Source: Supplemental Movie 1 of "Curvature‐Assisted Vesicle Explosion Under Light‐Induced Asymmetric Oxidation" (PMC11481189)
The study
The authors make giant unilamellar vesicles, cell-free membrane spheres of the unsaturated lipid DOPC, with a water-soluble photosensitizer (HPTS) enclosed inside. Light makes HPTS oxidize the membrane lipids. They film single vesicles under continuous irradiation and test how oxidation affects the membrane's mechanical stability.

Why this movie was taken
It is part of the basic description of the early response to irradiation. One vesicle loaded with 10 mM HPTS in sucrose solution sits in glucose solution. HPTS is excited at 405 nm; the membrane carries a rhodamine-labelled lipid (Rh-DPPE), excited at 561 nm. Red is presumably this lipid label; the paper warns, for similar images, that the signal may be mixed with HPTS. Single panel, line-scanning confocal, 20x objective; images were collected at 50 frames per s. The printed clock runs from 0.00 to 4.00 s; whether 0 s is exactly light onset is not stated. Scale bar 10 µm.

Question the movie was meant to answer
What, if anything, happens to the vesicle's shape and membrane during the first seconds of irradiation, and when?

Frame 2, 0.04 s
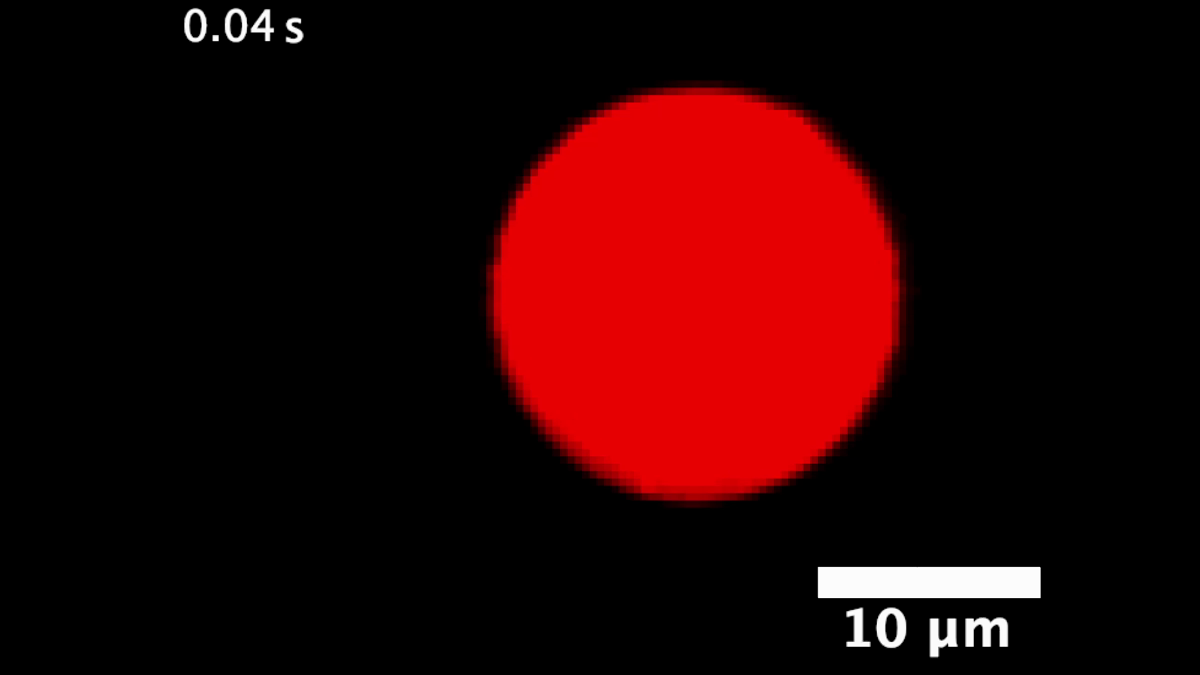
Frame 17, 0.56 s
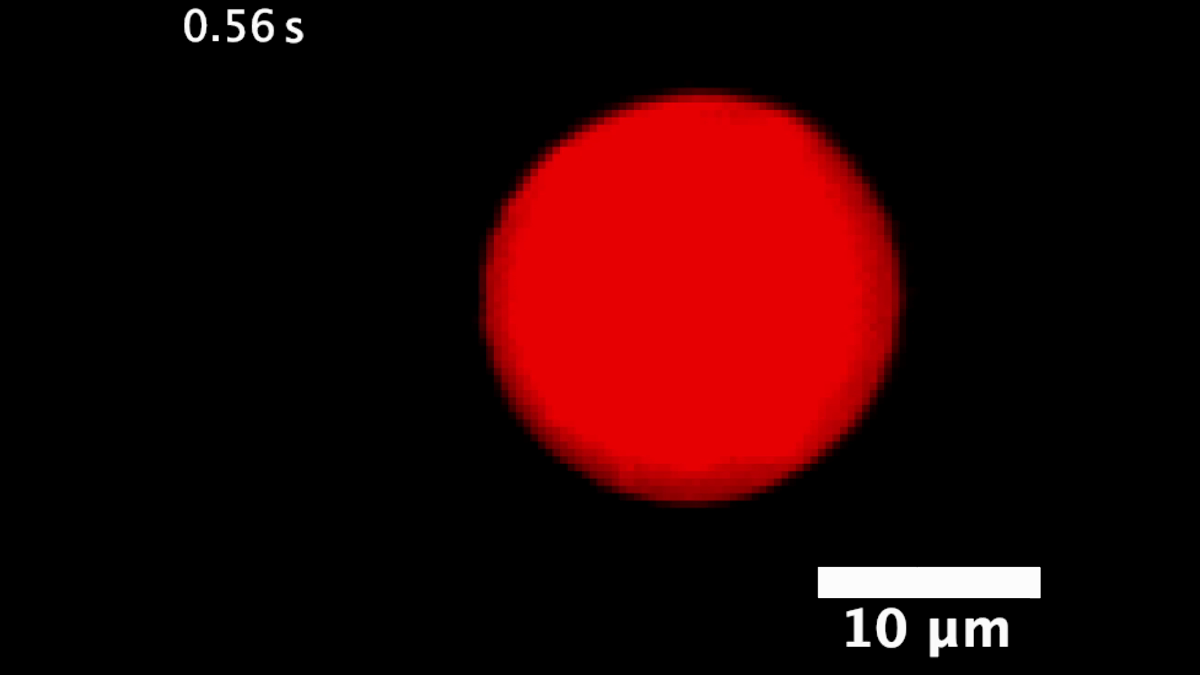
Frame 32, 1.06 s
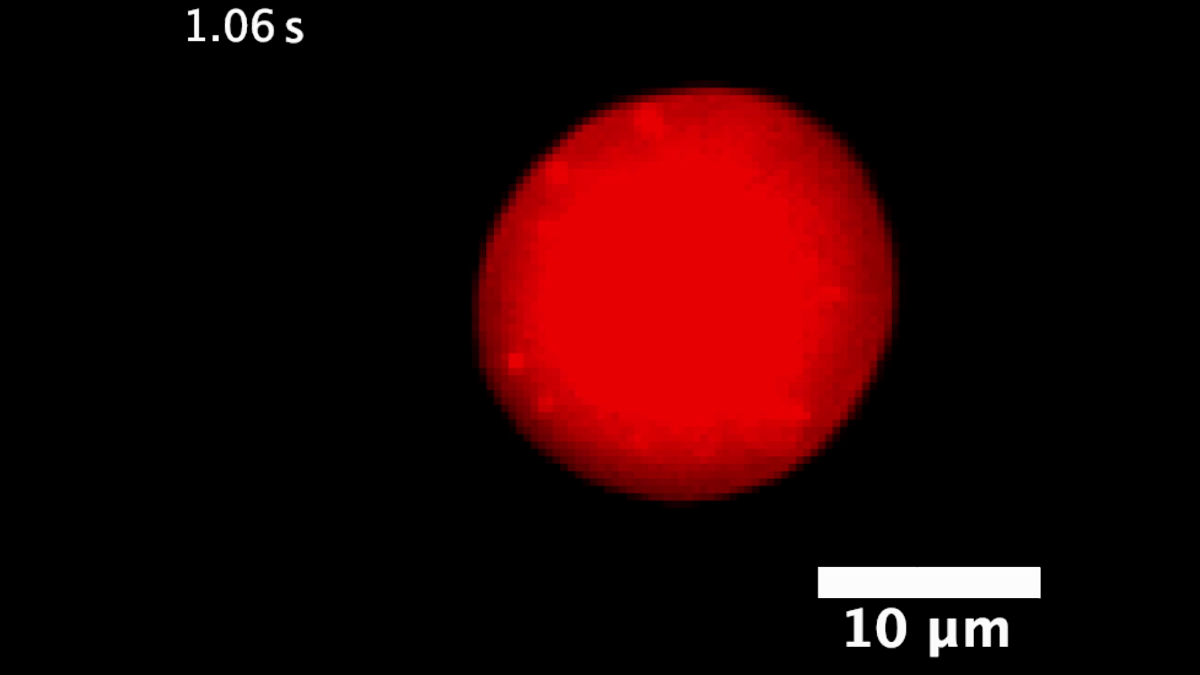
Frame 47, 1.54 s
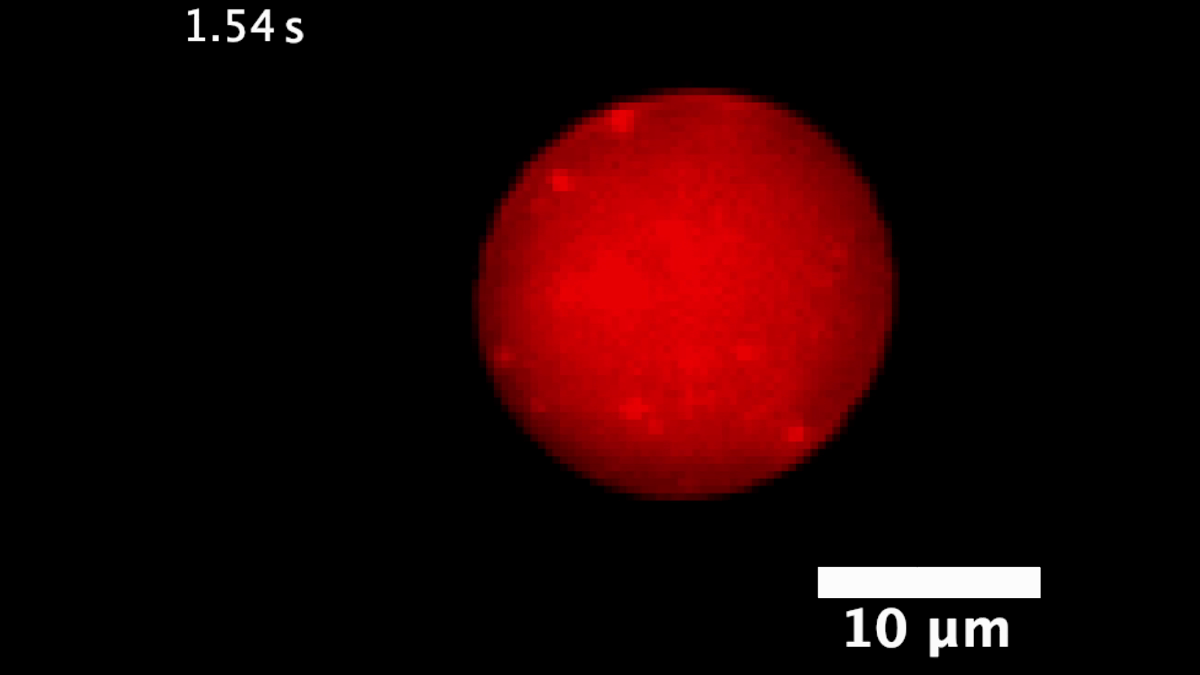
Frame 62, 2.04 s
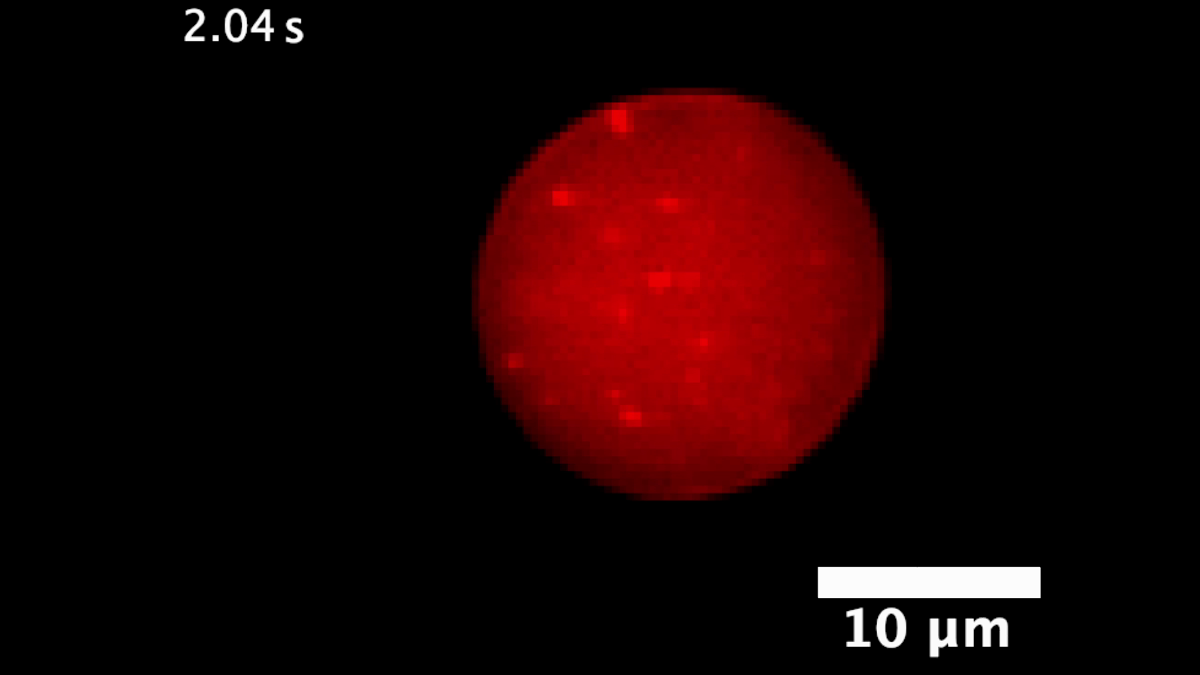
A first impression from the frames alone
One reversible oval excursion: slack appears within the first half second, then is gone by about 1.9 s under continued light. Seen: the vesicle leaves a circle at about 0.3 to 0.5 s, is most elongated (about 8%) near 1.26 s, is round by about 1.9 s and stays so to 4.00 s. The long axis hardly turns and no large pore or volume loss shows. Known: oxidized lipids with hydroperoxides occupy more area, giving slack. Inference: the membrane passes through an early area-gain phase, then a second process removes slack or raises tension (tiny water influx, folding, lipid loss, or a later oxidation product). Without a control, a single slow thermal swing could look the same.

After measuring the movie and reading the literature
Vesicle briefly turns oval, as paper already reports
When the light comes on, one artificial membrane sphere slowly becomes about 8% oval over 1.2 seconds and is round again by about 2 seconds; the paper already shows this same event, the visible shape needs only about 0.1% extra membrane, and the two other filmed vesicles do not show it (1 of 3).

The needed controls are absent: no early time course without dye or without light exists, and the two other filmed vesicles do not show the oval (1 of 3 do). The cause is therefore untested.

The oval itself is real. The first frame has no dye signal and the second is saturated, so the clock starts within 0.04 s of illumination. Four edge definitions give a round vesicle at first, a near-linear elongation to 7.5-8.6% at 1.23 s, and a return by about 1.9-2.0 s. The peak is 12 times the later scatter and the axis stays within roughly 24-36 degrees. It is one slow swing, not a series of fluctuations.

It needs little membrane: about 0.1% at constant volume, a lower bound because only one plane is seen. The section area itself is uncertain: the edges disagree, from +2.2% to -0.9% at the oval.

Could it be thermal? In a simulation with textbook constants, a slack vesicle often reaches this oval, and a tense one is as quiet as this vesicle is later, but no constant tension gave both in 280,000 runs. The membrane therefore probably changed tension. That does not say why.

Early oxidation, which enlarges lipids, fits the timing and is the paper's explanation; I put it at about 50%. Against it, the vesicles at 15 and 10 mM stay within 2.5% of round for three seconds, where a synthetic 7.5% stretch is recovered, though a 4% one would be hard to see in Movie 3. Slack or re-tensing from other causes stays at about 40%: another laboratory reports shape changes on illuminating deflated vesicles without photosensitizer, and the dye-free control here has no still between 20 ms and 10 s. Drift coincides with the oval, but Movie 2 drifts as fast and stays round.

The first reader's second process, removing slack, is permitted but unidentified. A volume gain near 0.15% would suffice and is invisible here. The paper's next reaction, near 0.095 per s, is slower than the return, though little area has to go.

The event was the movie's purpose. The text, the Movie S1 caption and Fig. S3 report the deformation and return in 'about a second' and read its end as completion of the first reaction. What I add is a time course for one vesicle, an end nearer 2 s, the small area, and 0 of 2 repeats. These caution against using the oval as a reaction clock; they are not a new finding.

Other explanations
1. Pure thermal swing at constant tension, about 5%. For: size and slow rise fit a slack vesicle (7% rms, about 4 s); single event. Against: never reproduced together with the later quiet in the simulation, which uses assumed rigidity and viscosity, one mode, and a round start.
2. Slack or tension change not caused by oxidation (pre-existing slack, osmotic mismatch after dilution, light or heat alone, flow), about 40%. For: 0 of 2 repeats; PMC8323123 reports fluctuations and shape changes on illuminating deflated vesicles without photosensitizer; leftward drift of 0.3-0.4 um/s before 2 s falls to 0.07-0.2 afterwards, with a strain-rate scale of about 0.04 per s, like the rise. Against: Movie 2 drifts as fast in its first second (about 0.42 um/s) and stays round; the axis is not along the drift; the paper's HPTS-free vesicle looks round, but with no still between 20 ms and 10 s (Fig. S5A).
3. Imaging artefact, under 5%. For: heavy saturation; false ovals from halo in Movie 3; section area depends on the edge used. Against: four edges agree on the oval, its axis is oblique to the scan directions, and it rises and falls while bleaching is monotonic.

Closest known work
Nearest: PMC11481189 (the source, opened): same vesicle, same event, same LOOH reading of the slack. Left as new: only the numbers (time course, about 0.1% lower-bound area, end near 2 s, 0 of 2 repeats) and the point that the return implies re-tensing.
PMC8323123 (opened, passages): Ce6 vesicles under 405 nm; area and curvature change within seconds, shrinkage over minutes; the no-photosensitizer control still shows fluctuations and shape changes. Different dye, deflated vesicles, ends in fission.
PMC11603768 (opened, passages): Fenton oxidation, hydroperoxides first and truncated lipids later; not light driven, no early oval.
PMC6096984 (search abstract only): photoswitch area increase above 5% with reversible budding; not oxidation.
PMC3907217 and PMC2749755 (tried, not in the open collection), and Sankhagowit et al. 2014, 'dynamics of giant unilamellar vesicle oxidation probed by morphological transitions', cited by the supplement and not read: from memory and title, area rise followed by area loss in oxidised vesicles is a known sequence. Leads only.

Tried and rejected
High threshold (120): follows rim bleaching, not the edge. Low-level, half-maximum and steepest-edge contours early in Movies 2 and 3: rejected as halo, replaced by levels 160/200 with a spike-in; the spike-in shows Movie 3 is weak for a 4% oval. Section area as a swelling measure: edge definitions disagree by about 3% (+2.2% to -0.9%), far above the 0.05% radius change sought. Modes 3-5 as tension proxy: weak rise only, 0.006 to 0.010 near 1 s. Drift as cause: Movie 2 drifts as fast without an oval. Constant-tension thermal null: simulated, 0 of 280,000. Cannot be run on these files: dark, HPTS-free and dose controls, tension. First contour script failed and was rewritten. Searches returned no closer open paper.

